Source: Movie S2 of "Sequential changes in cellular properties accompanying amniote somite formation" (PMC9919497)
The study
The authors use scanning electron microscopy, immunostaining and confocal microscopy on fixed chick embryos to study cell shape and cell polarity along the pre-somitic mesoderm (PSM), the tissue that is segmented into somites in head-to-tail order.

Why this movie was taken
Fixed embryos give positions along the PSM, not times. To relate position to time, cells just entering the caudal PSM were labelled with the fluorescent dye DiI (presumably the red in the frames) and the living embryo was filmed. This is embryo 2 of two analysed; no other treatment is mentioned. Single panel, with red over a greyscale view of the embryo. Filming lasted about 28 h 10 min; 170 frames would mean about 10 min per frame (inferred, not stated). No clock or scale bar is visible in the first and last frames. The authors measured the length of segmented tissue, the PSM length, and the distance from the DiI front to the newest somite border.

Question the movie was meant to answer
Where are the labelled cells relative to the newest somite border over time, and is any change in that distance steady?

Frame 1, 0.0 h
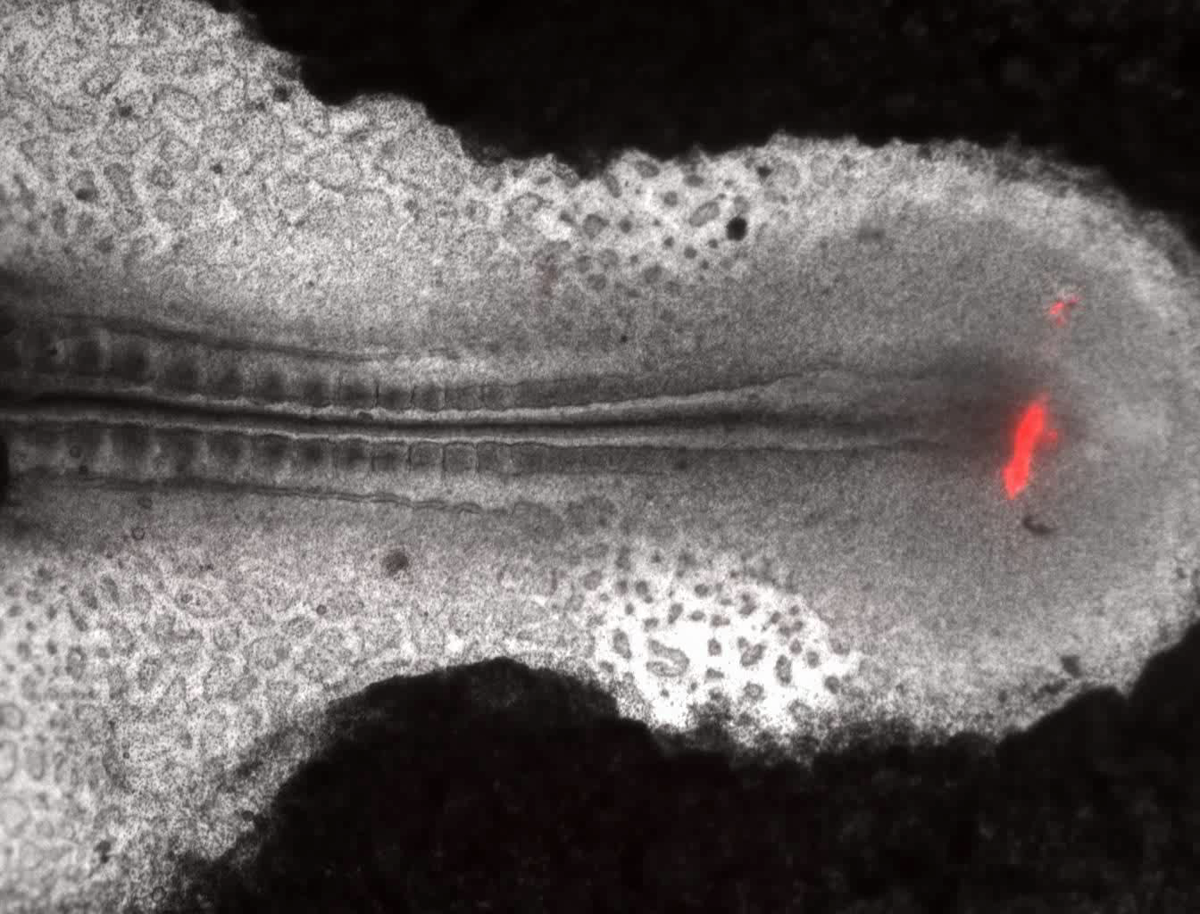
The chick embryo is adding body segments from head to tail. Paired strips of pre-somitic mesoderm (PSM) flank the neural tube and notochord, and at their head ends mesenchymal cells become epithelial and separate as somites. At their tail ends, progenitors around the regressing primitive streak supply new cells. From other work, an oscillating "segmentation clock" and opposing FGF/Wnt and retinoic acid gradients set when and where each border forms. A PSM cell is therefore overtaken by the segmentation front mainly because borders form ever closer to it while new tissue is added behind it.

DiI inserts into membranes and stays with the marked cells and their descendants, so its distance to the newest border can turn position along the PSM into time.

At the start, about a dozen somite pairs are in view, blocky and sharply bordered near the newest, while the PSM behind them is still unsegmented. The neural folds lie close together beside the somites but spread apart caudally, so neurulation is also incomplete there. The labelled cells form a short band across the caudal midline region, with a small separate group to one side, almost a full PSM length from the newest border. Some probably are still progenitors rather than committed PSM. In the flanking extraembryonic tissue, the mottled clusters are probably blood islands.

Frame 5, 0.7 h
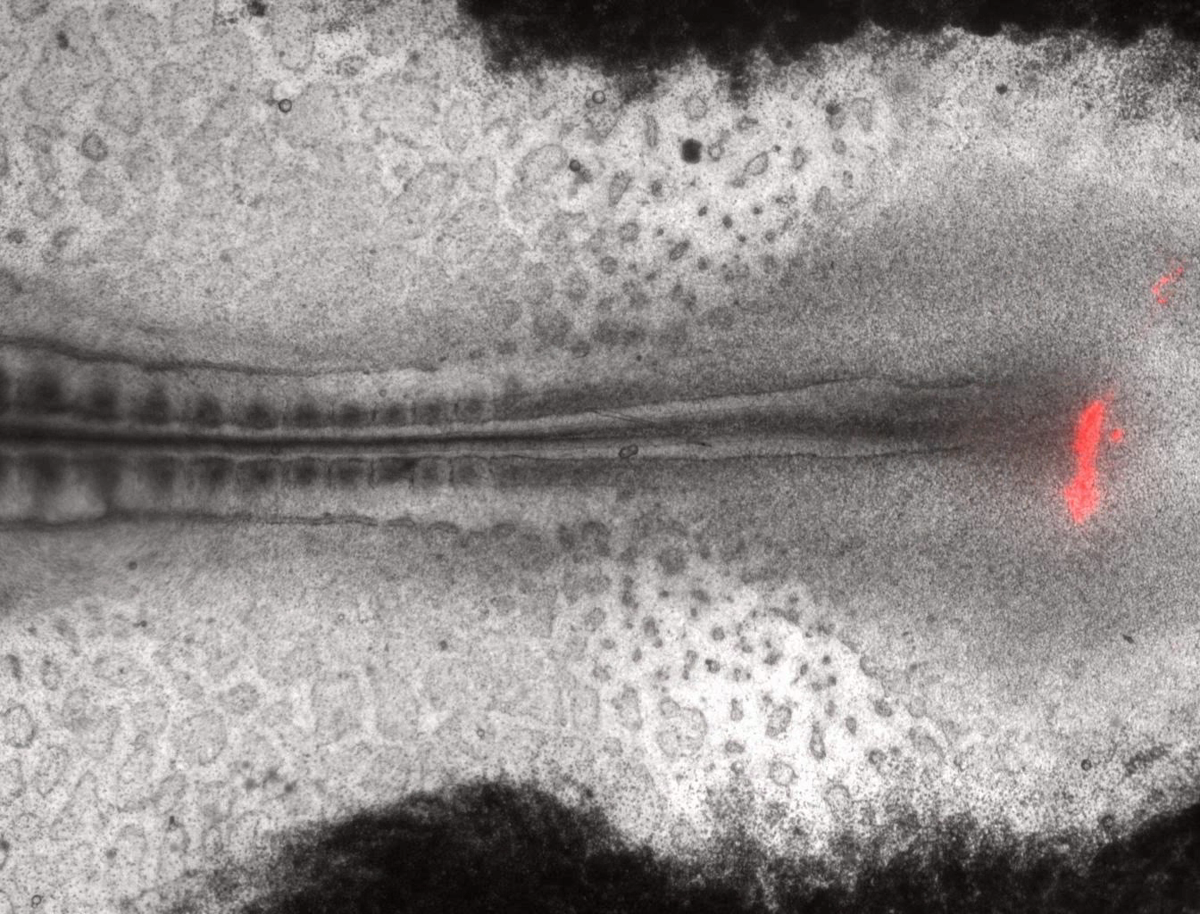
The embryo's tissues are spreading faster than any change in segmentation can be read. The translucent area around the embryo widens, the opaque, yolk-rich borders retreat, and the blood islands move away from the midline. Somites lengthen by roughly a tenth, and the labelled band also stretches. This is probably the blastoderm flattening under tension from its expanding margin, perhaps aided by settling in culture; a magnification change could contribute, though the greater sideways stretch argues against that alone.

The DiI front is now slightly farther from the newest border, but by about the same proportion as the somites have grown, so in somite lengths its position is almost unchanged. I cannot identify a new border with confidence, as expected when chick somites form about every 90 minutes.

The small labelled group shifts steadily outward and tailward relative to the band, more than general stretching explains. It probably lies in more lateral tissue, or in another layer, and may not track the PSM. The caudal neural folds remain apart.

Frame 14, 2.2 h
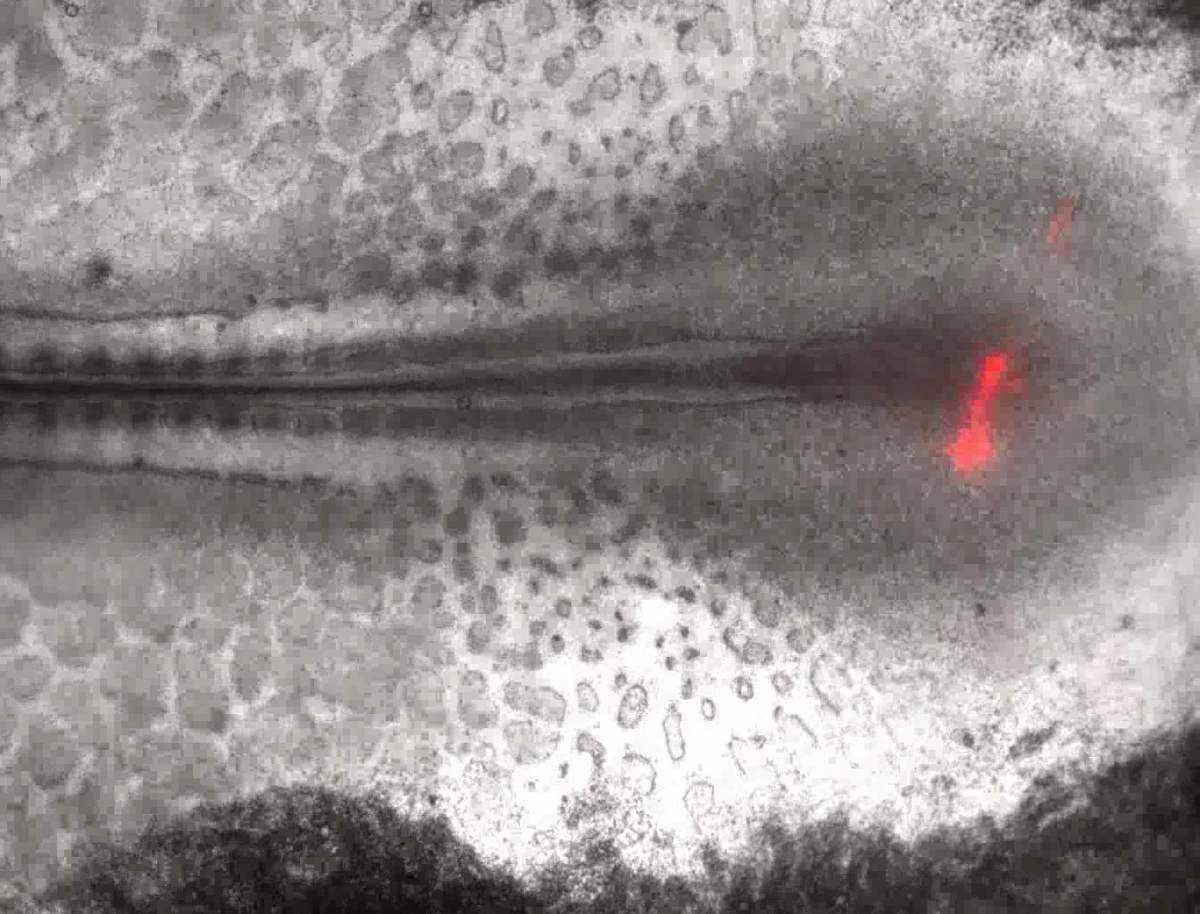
The caudal body is still extending about as fast as segmentation advances, so the labelled cells have gained no clear ground on the somites. The whole embryo has shifted in the field, but the DiI front stays roughly a full PSM length behind the newest distinct border, with the gap unchanged or slightly larger. About 1.5 h should allow roughly one new somite pair; the newest borders may include one, though I cannot confirm it. A steady or growing gap would fit tail-end addition and elongation offsetting border advance.

The caudal neural folds have drawn closer together ahead of the label, consistent with continuing neural tube closure. Faint midline signal reaches farther headward, perhaps from labelled axial cells left behind as the streak regresses, or from out-of-focus dye. The small side group's tailward drift has nearly stopped.

Extraembryonic tissue shows a clearer network of channels around darker patches, probably an assembling vascular plexus, so not all the mottling called blood islands earlier need be that; refocusing may add contrast.

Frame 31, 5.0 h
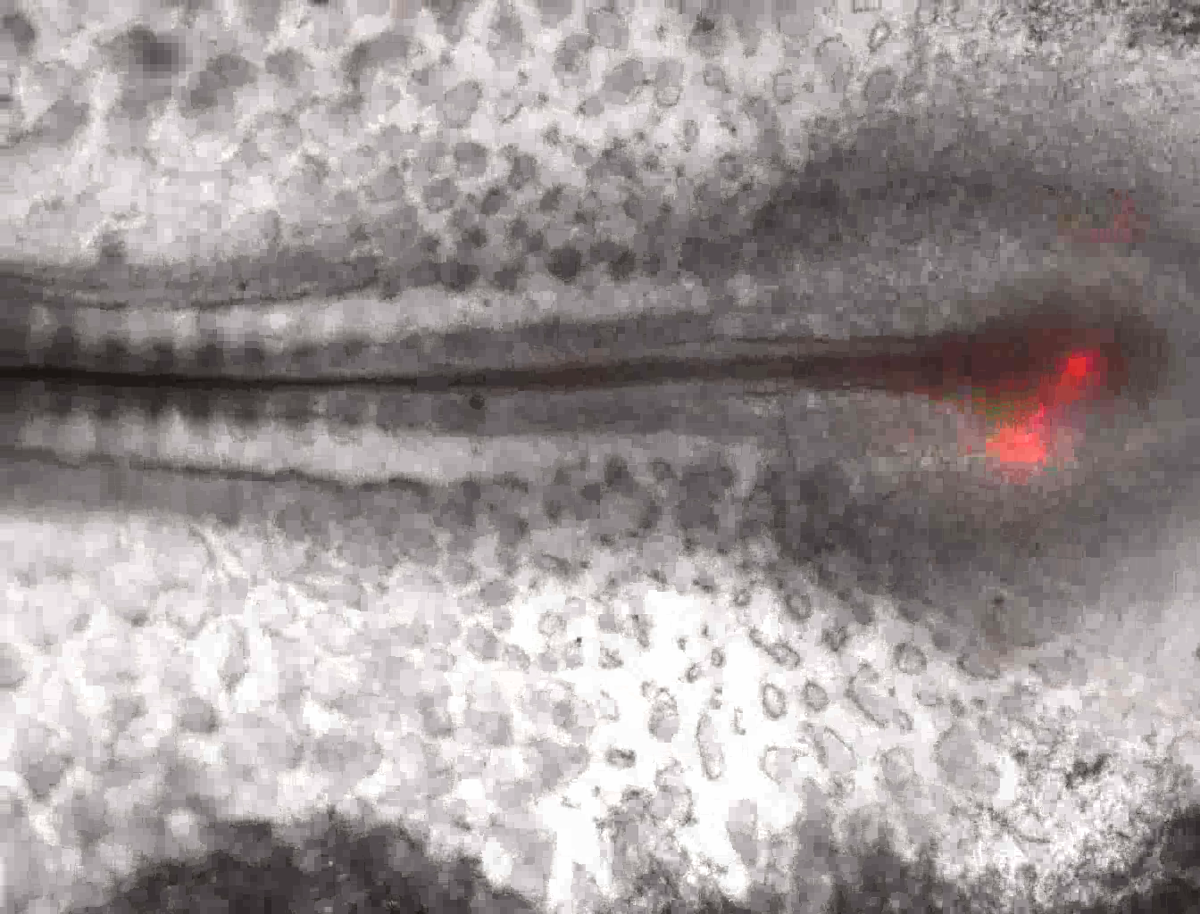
The tail-end progenitor zone keeps moving caudally while cells that have left it lag behind, and this is starting to sort the labelled population. The midline end of the DiI band travels tailward, mostly after about 3.7 h, farther than its lateral end, so the band becomes steadily more oblique. Probably the midline cells are still in or near the regressing streak, whereas the lateral cells have entered the PSM on one side; tissue shear could contribute.

Somites still form well ahead of the label. The gap to the newest readable border stays about one PSM length, so there is no clear net approach, although nearly 3 h should allow about two new pairs.

Faint signal now runs farther headward as a narrow midline trail, which favours labelled axial cells left behind over dye haze alone. The neural folds have come together farther caudally, consistent with advancing closure. The dimming side group has resumed its tailward drift, so its earlier pause was temporary.

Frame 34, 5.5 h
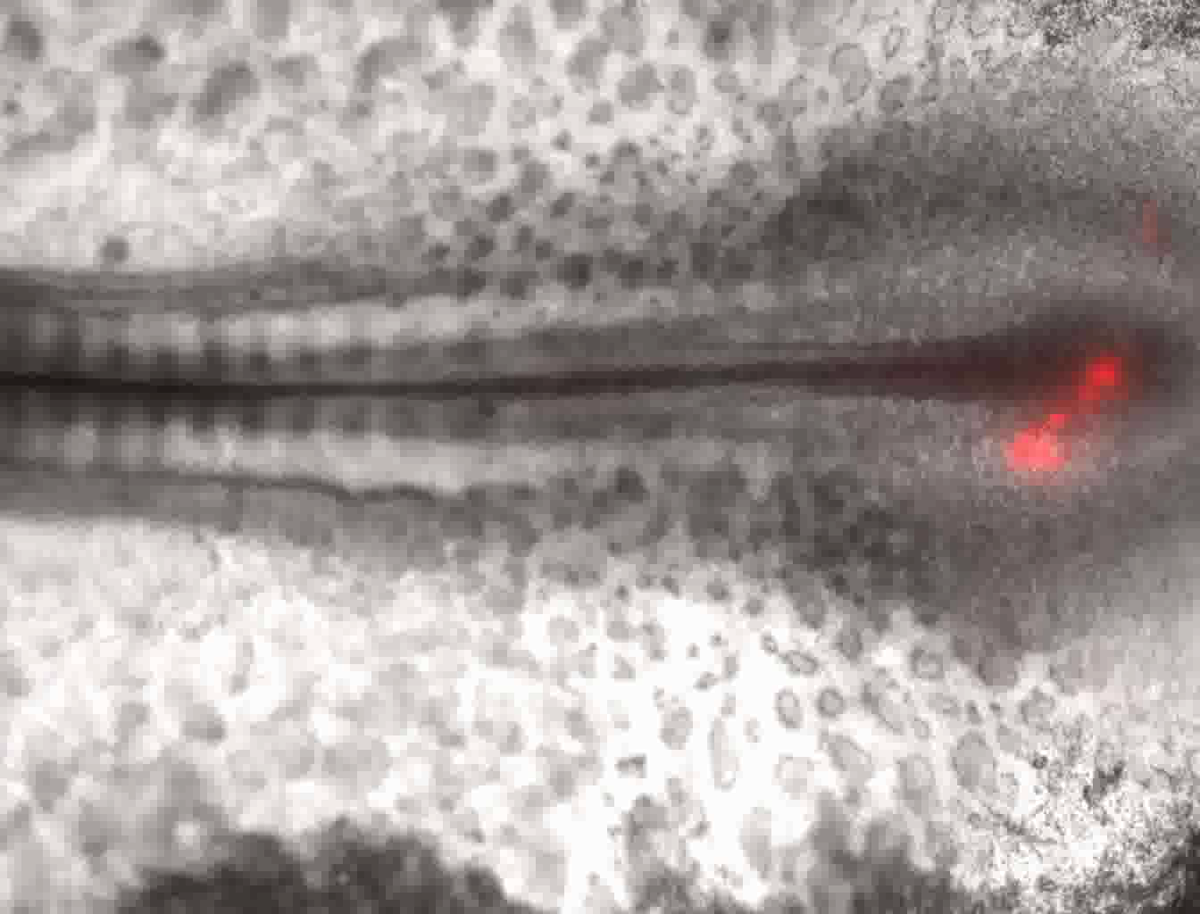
The embryo keeps lengthening along its axis, and the labelled cells are carried along with it. Both ends of the DiI band move steadily tailward, but nearby blood islands shift by a similar amount while tissue beside the older somites barely moves. Most of this displacement is therefore axial stretching of the whole sheet, by roughly 2%, rather than migration of the labelled cells. The midline end gains only slightly on the lateral end. This weakly supports continued streak regression but is too small to be firm evidence.

The label has not clearly approached the newest border. Half an hour is only about a third of a typical chick somite cycle, so no whole new pair need form, and I cannot identify one.

The faint midline trail persists, still consistent with labelled axial cells left behind. The narrower halo around the band probably reflects image compression rather than dye loss or cells gathering. The small side group continues tailward, mostly with the tissue around it.

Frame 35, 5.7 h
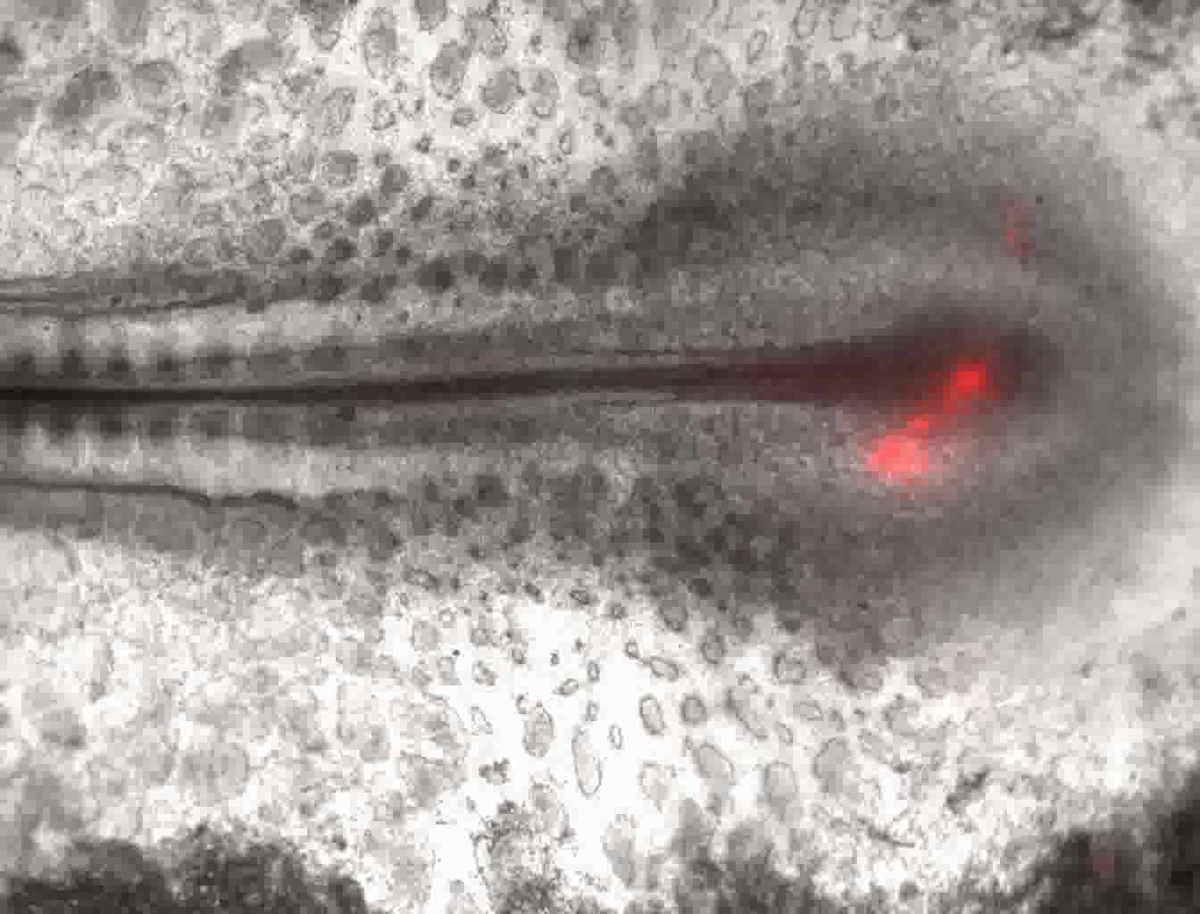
The embryo was repositioned in the field, but its axis also lengthens slightly over these roughly 10 minutes. Somites, blood islands, both ends of the DiI band and the small side group all shift headward together, so the labelled cells have not migrated toward the somites. The shift is smoothly graded, largest in the trunk and smallest at the tail end, which puts the tail about a tenth of a somite length farther from the somites. This is the continuing axial stretch, fast enough to read even in one short interval. No new border can be identified, as expected in a small fraction of a somite cycle, and the band's obliquity is unchanged.

The new view takes in more of the caudal end, where dense tissue curves around the end of the midline and gives way to thinner, translucent tissue. The band's midline end lies just ahead of where the thick, dark axial tissue fades. This fits the earlier suggestion that those cells are still in or near the regressing streak, while the lateral end lies in or near the caudal PSM on one side. Position alone cannot show whether any are still progenitors.

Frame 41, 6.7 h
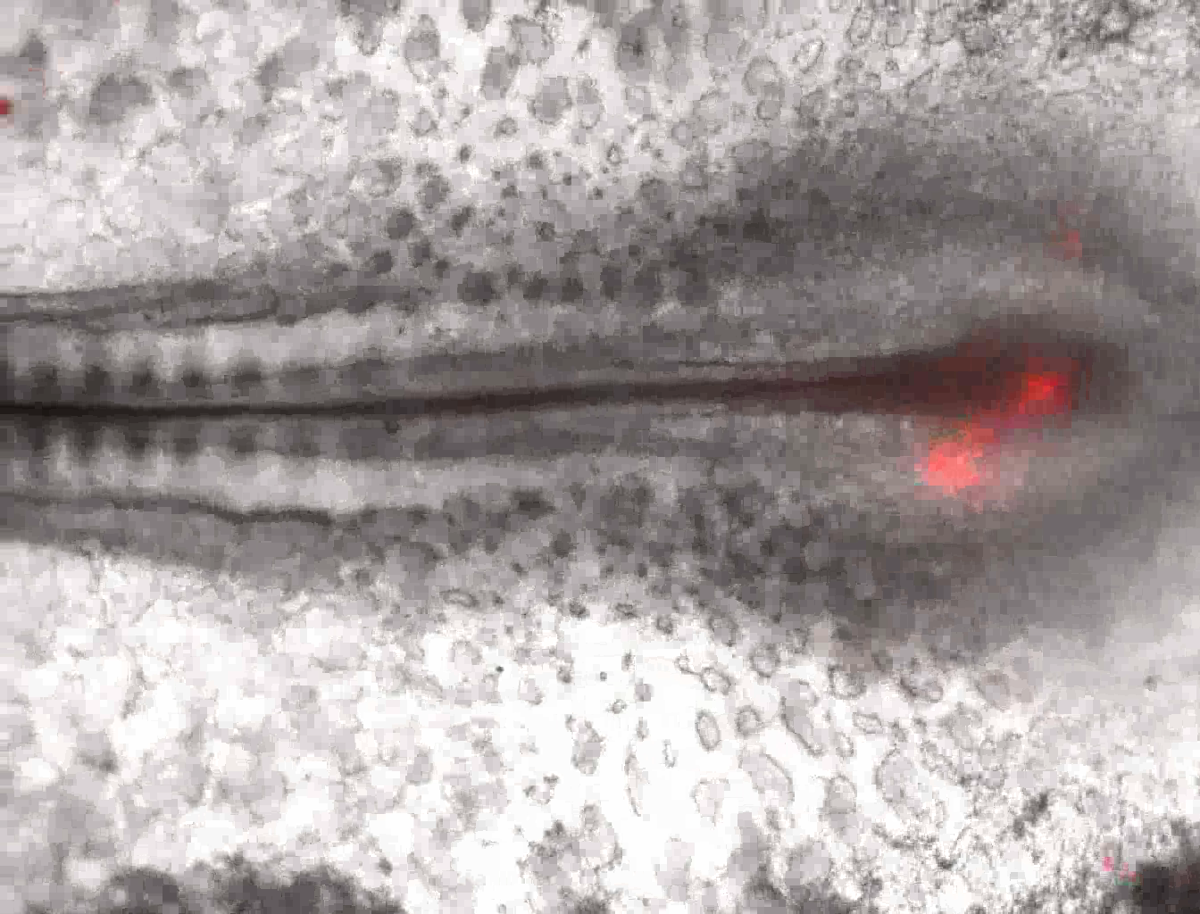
The embryo's axis is lengthening fastest at its tail end, and this keeps sorting the labelled cells. Older somites move only a little tailward and blood islands beside the PSM move more, so the sheet is still stretching. The midline DiI cluster outruns that stretch, steadily gaining on both the lateral cluster and the small side group, although the side group lies even farther caudally. The bridge between the two clusters lengthens by roughly a tenth and fades. The midline cluster also keeps pace with the end of the thick axial tissue. This strengthens the case, weak at 5.5 h, that these cells ride with the regressing streak or forming tail bud while the lateral cells lag in the PSM.

The newest somites separate more crisply, but I cannot confirm a new pair, and an hour is less than one typical cycle. The gap from readable border to DiI front widens by perhaps half a somite length, so elongation still at least offsets segmentation. A bright speck drifting headward through the extraembryonic area moves against the tissue and is probably loose, not migrating mesoderm.

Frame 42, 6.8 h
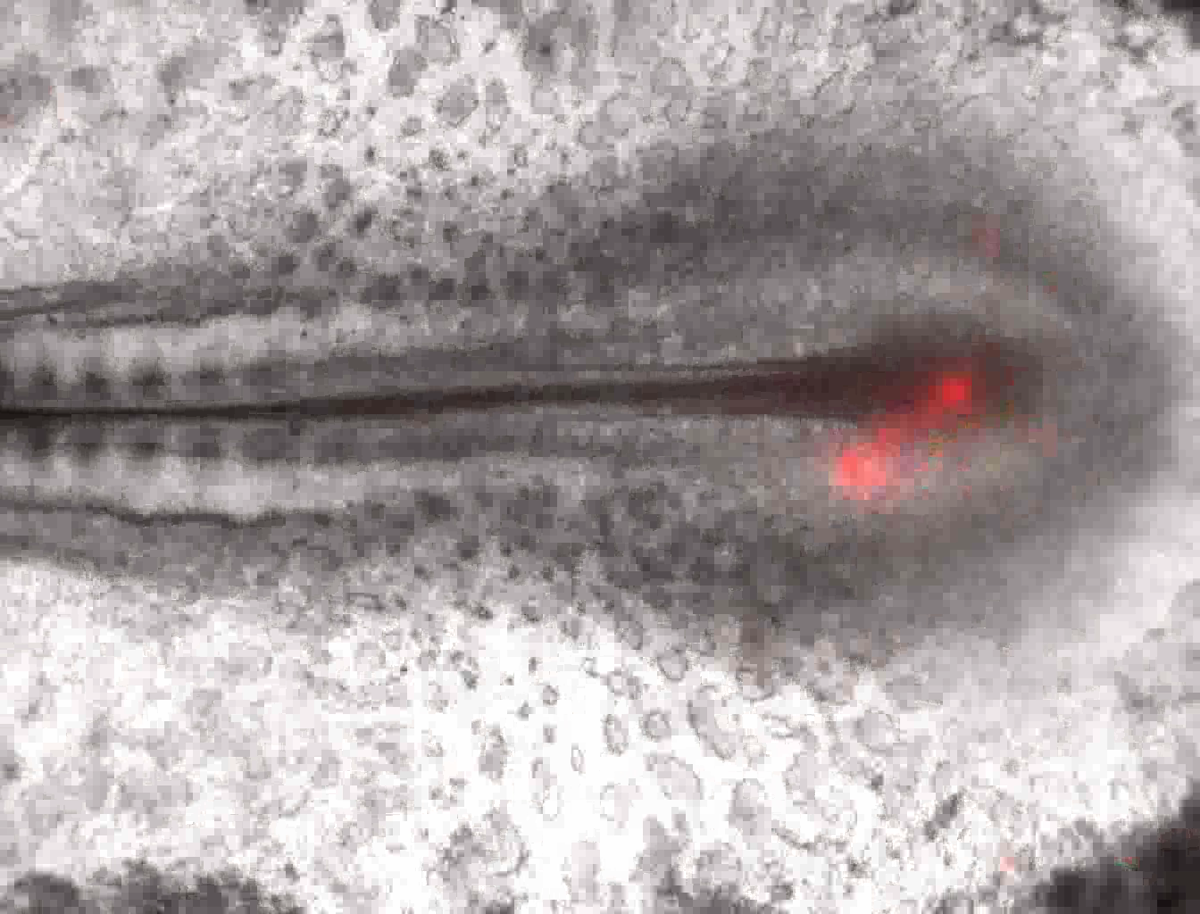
The tail end keeps extending even over these roughly 10 minutes, during which the embryo was repositioned again. Somites, blood islands, both DiI clusters and the small side group all shift headward, but the shift shrinks steadily from trunk to tail. The caudal end thereby gains about a fifth of a somite length on the somites. The labelled cells keep the band's obliquity, and their distance from the readable somites is unchanged or very slightly larger. A faint block behind the last clear somite may be the next pair condensing, but I cannot confirm it.

The view now includes the whole caudal end, where a dense crescent of tissue arches around the axis. The midline DiI cluster still lies just inside the end of the thick axial tissue, as expected for cells in the regressing streak or forming tail bud. The bridge between the clusters is dim but continuous, so the population is being drawn out rather than split.

